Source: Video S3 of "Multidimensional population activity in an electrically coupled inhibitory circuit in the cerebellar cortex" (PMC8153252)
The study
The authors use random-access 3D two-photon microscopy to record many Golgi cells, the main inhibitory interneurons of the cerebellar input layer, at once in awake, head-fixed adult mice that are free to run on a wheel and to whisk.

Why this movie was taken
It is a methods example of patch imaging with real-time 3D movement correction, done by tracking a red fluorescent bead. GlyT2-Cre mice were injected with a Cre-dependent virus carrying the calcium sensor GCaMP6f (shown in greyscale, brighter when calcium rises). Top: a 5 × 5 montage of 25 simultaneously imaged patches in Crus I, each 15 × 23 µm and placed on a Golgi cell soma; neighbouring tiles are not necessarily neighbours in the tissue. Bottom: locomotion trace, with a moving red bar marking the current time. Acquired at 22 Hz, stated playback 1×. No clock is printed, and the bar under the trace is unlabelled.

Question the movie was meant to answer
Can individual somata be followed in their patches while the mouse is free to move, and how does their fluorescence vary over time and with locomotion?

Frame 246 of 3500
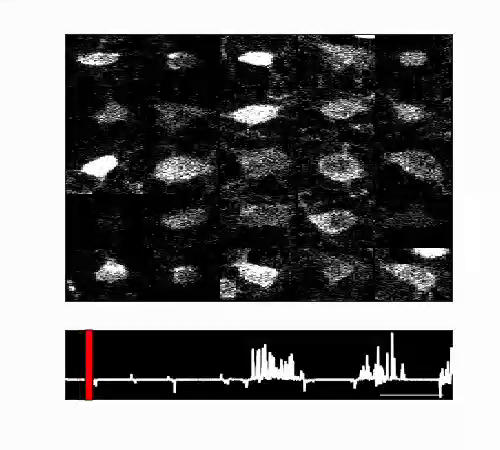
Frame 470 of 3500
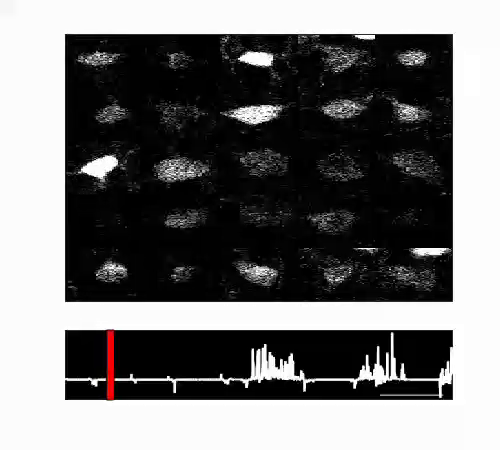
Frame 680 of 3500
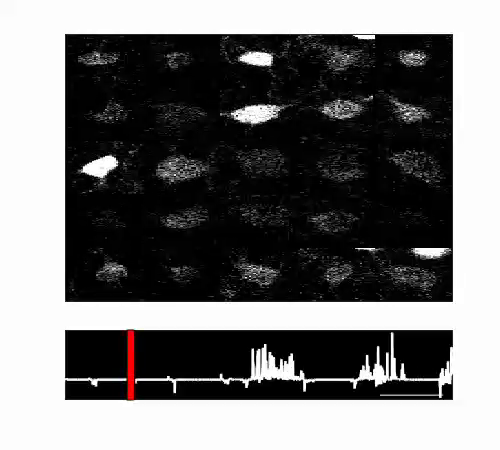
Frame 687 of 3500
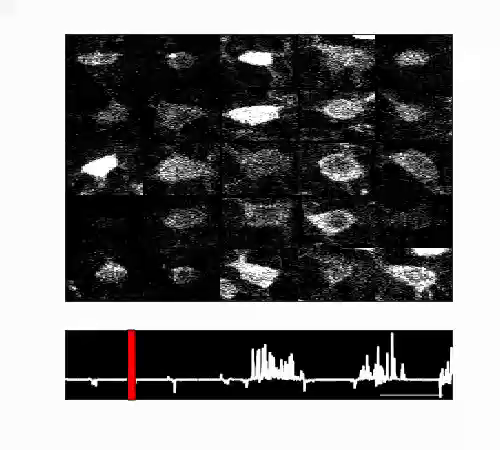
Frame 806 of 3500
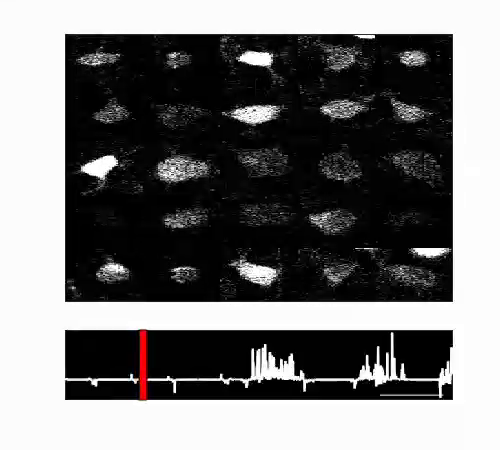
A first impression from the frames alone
Two response phases recruit different cells and tend to match opposite wheel deflections. After the early steps a fast phase is followed by a second peak 2-4 s later. The fast phase favours the ring-shaped, tapered and last bottom-row somata (687, 1065, 1611, 2955); the later phase favours the second third-row soma and the first and second bottom-row somata (300, 1198, 1697). In several events the fast phase sits near a small upward deflection and the late phase near a downward one. If downward means backward wheel motion, the order could reflect forward stepping versus backing up or bracing, not only slow circuit dynamics. The first and last events lack a clear upward deflection at the step, and the sign of the trace is not stated. Direction preference and a fixed delay are therefore confounded here.

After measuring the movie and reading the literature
Golgi cells' fast-then-slow response ignores wheel direction
When one resting mouse stirred, most of its 25 imaged Golgi cells brightened in a quick step and many again in a slower wave, but a longer plot of the same session shows population patterns in the same fast-then-slow order in six movements where the wheel turned in the opposite sequence, so the waves are probably not forward and backward signals.

Golgi cells restrain the granule cells at the cerebellum's input. The first reader saw two phases of activity whenever a resting mouse stirred and suggested that early cells report forward, and late cells backward, wheel motion. The decisive check, signed velocity with limb and whisker video, cannot be run here; what follows is one session of 25 cells.

The two phases are there. In five of five events 23-25 cells step up together, and a population peak follows 48-84 frames later, about 1.5-2.6 s on the published 20 s bar. Each cell's late-to-early balance repeats in ten of ten event pairs (0.52-0.82), also without five clipped cells.

'Different cells' is too strong. In four of five events 8-9 cells show two clear peaks, mostly the supposedly early ones, and the tapered cell is late-biased in four of five. Brightness and decay time explain part of the bias (rho about 0.5). How far the two patterns differ depends on the assumed sensor decay.

The wheel link is weaker. An upward deflection accompanies the step in three of five events; a downward one follows in five of five. Running resembles neither pattern, and the single isolated downward deflection does not recruit the late group.

The best evidence is the paper's Figure S11D, the same session for longer. By eye, in six of six clear down-then-up movements the brief mode 4 still comes first, now on the downward deflection; mode 2 peaks later in six and mode 3 rises later in five. About seven of 22 spikes have almost no wheel motion. Modes are not cells, but in my own decomposition a component jumps at five of five steps and separates the named early (3/3) from late cells (4/4). That it is the paper's mode 4 is inferred.

Against this, late-peak timing tends to follow the downward deflection (r=0.81, p=0.09, n=5), and the most late-weighted component rises into the late phase in only three of five events. Movement duration, a circuit delay and sensor kinetics remain mixed; no mechanism was tested.

The nearest known work is the source paper, which plots these modes and classifies fast and late Golgi responses to air puffs. It does not discuss wheel sign, and eight searches surfaced no Golgi-cell study of backward motion among titles and abstracts. The observation is an ordinary example of the paper's message; the direction reading should be dropped.

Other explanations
A) Forward/backward tuning: about 5%. For: up-then-down in 3 of 5 movie events; late timing tends to follow the downward deflection (n=5, p=0.09). Against: 6 of 6 reversed events in Fig S11D keep the order; running and the one isolated downward event do not separate the groups.
B) Indicator kinetics and brightness acting on one drive: about 15% as the whole account, likely as a contribution. For: rho 0.51 (p=0.008) with decay time, 0.53 (p=0.006) with baseline. Against: second rises in 8-9 of 25 cells in 4 of 5 events; dips after the step in r2c3 and r4c2. Not tested by a full per-cell kinetic model.
C) Fixed-delay circuit dynamics: about 15%, not excluded. For: order constant, also in events with nearly no wheel motion, several of which show only a short slow mode. Against: latency 48-84 frames, tending to follow movement.
D) Motion, focus or splices: under 5% for the two phases. Lateral shift negligible; small z shifts not measurable here and could contribute to the dips.
(A-D overlap with the main account, so the figures need not sum to 100.)

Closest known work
PMC8153252 (source, opened) is nearest: same session in Fig S11D and fast versus late/sustained Golgi classes. It differs in using air puffs on a sub-second scale for the classes. Left as new: only the explicit per-cell late/early index in spontaneous events (5 events, 25 cells) and the reading that order survives reversed wheel motion (6 of 6), both drawn from published material.
PMC6136788 (passages opened): putative Golgi cells and others in walking mice tuned to step phase, speed and (abstract) yaw; not a fast/late sequence; no backward result in the passages returned.
PMC2954316 (passages opened): synaptic input excites or inhibits coupled Golgi cells; slice and model, far faster; not tested here.
PMC3411825, PMC4882376 (abstracts only): widespread locomotion-related activity; correlated activity of coupled Golgi cells.

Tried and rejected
Lateral motion (positive control passed). Clipping as the source of repeatability: index still repeats in 20 cells. Kinetics alone: partial. Running and isolated downward motion as direction tests: neither separates groups, and results depend on decay setting. Fixed delay versus lock to movement: undecided, n=5. mmc3 as replication: unusable. Failed calls: 16 (software argument), 19 (page could not be shown). Sampling every 6 frames hides onset order finer than about 0.2 s.

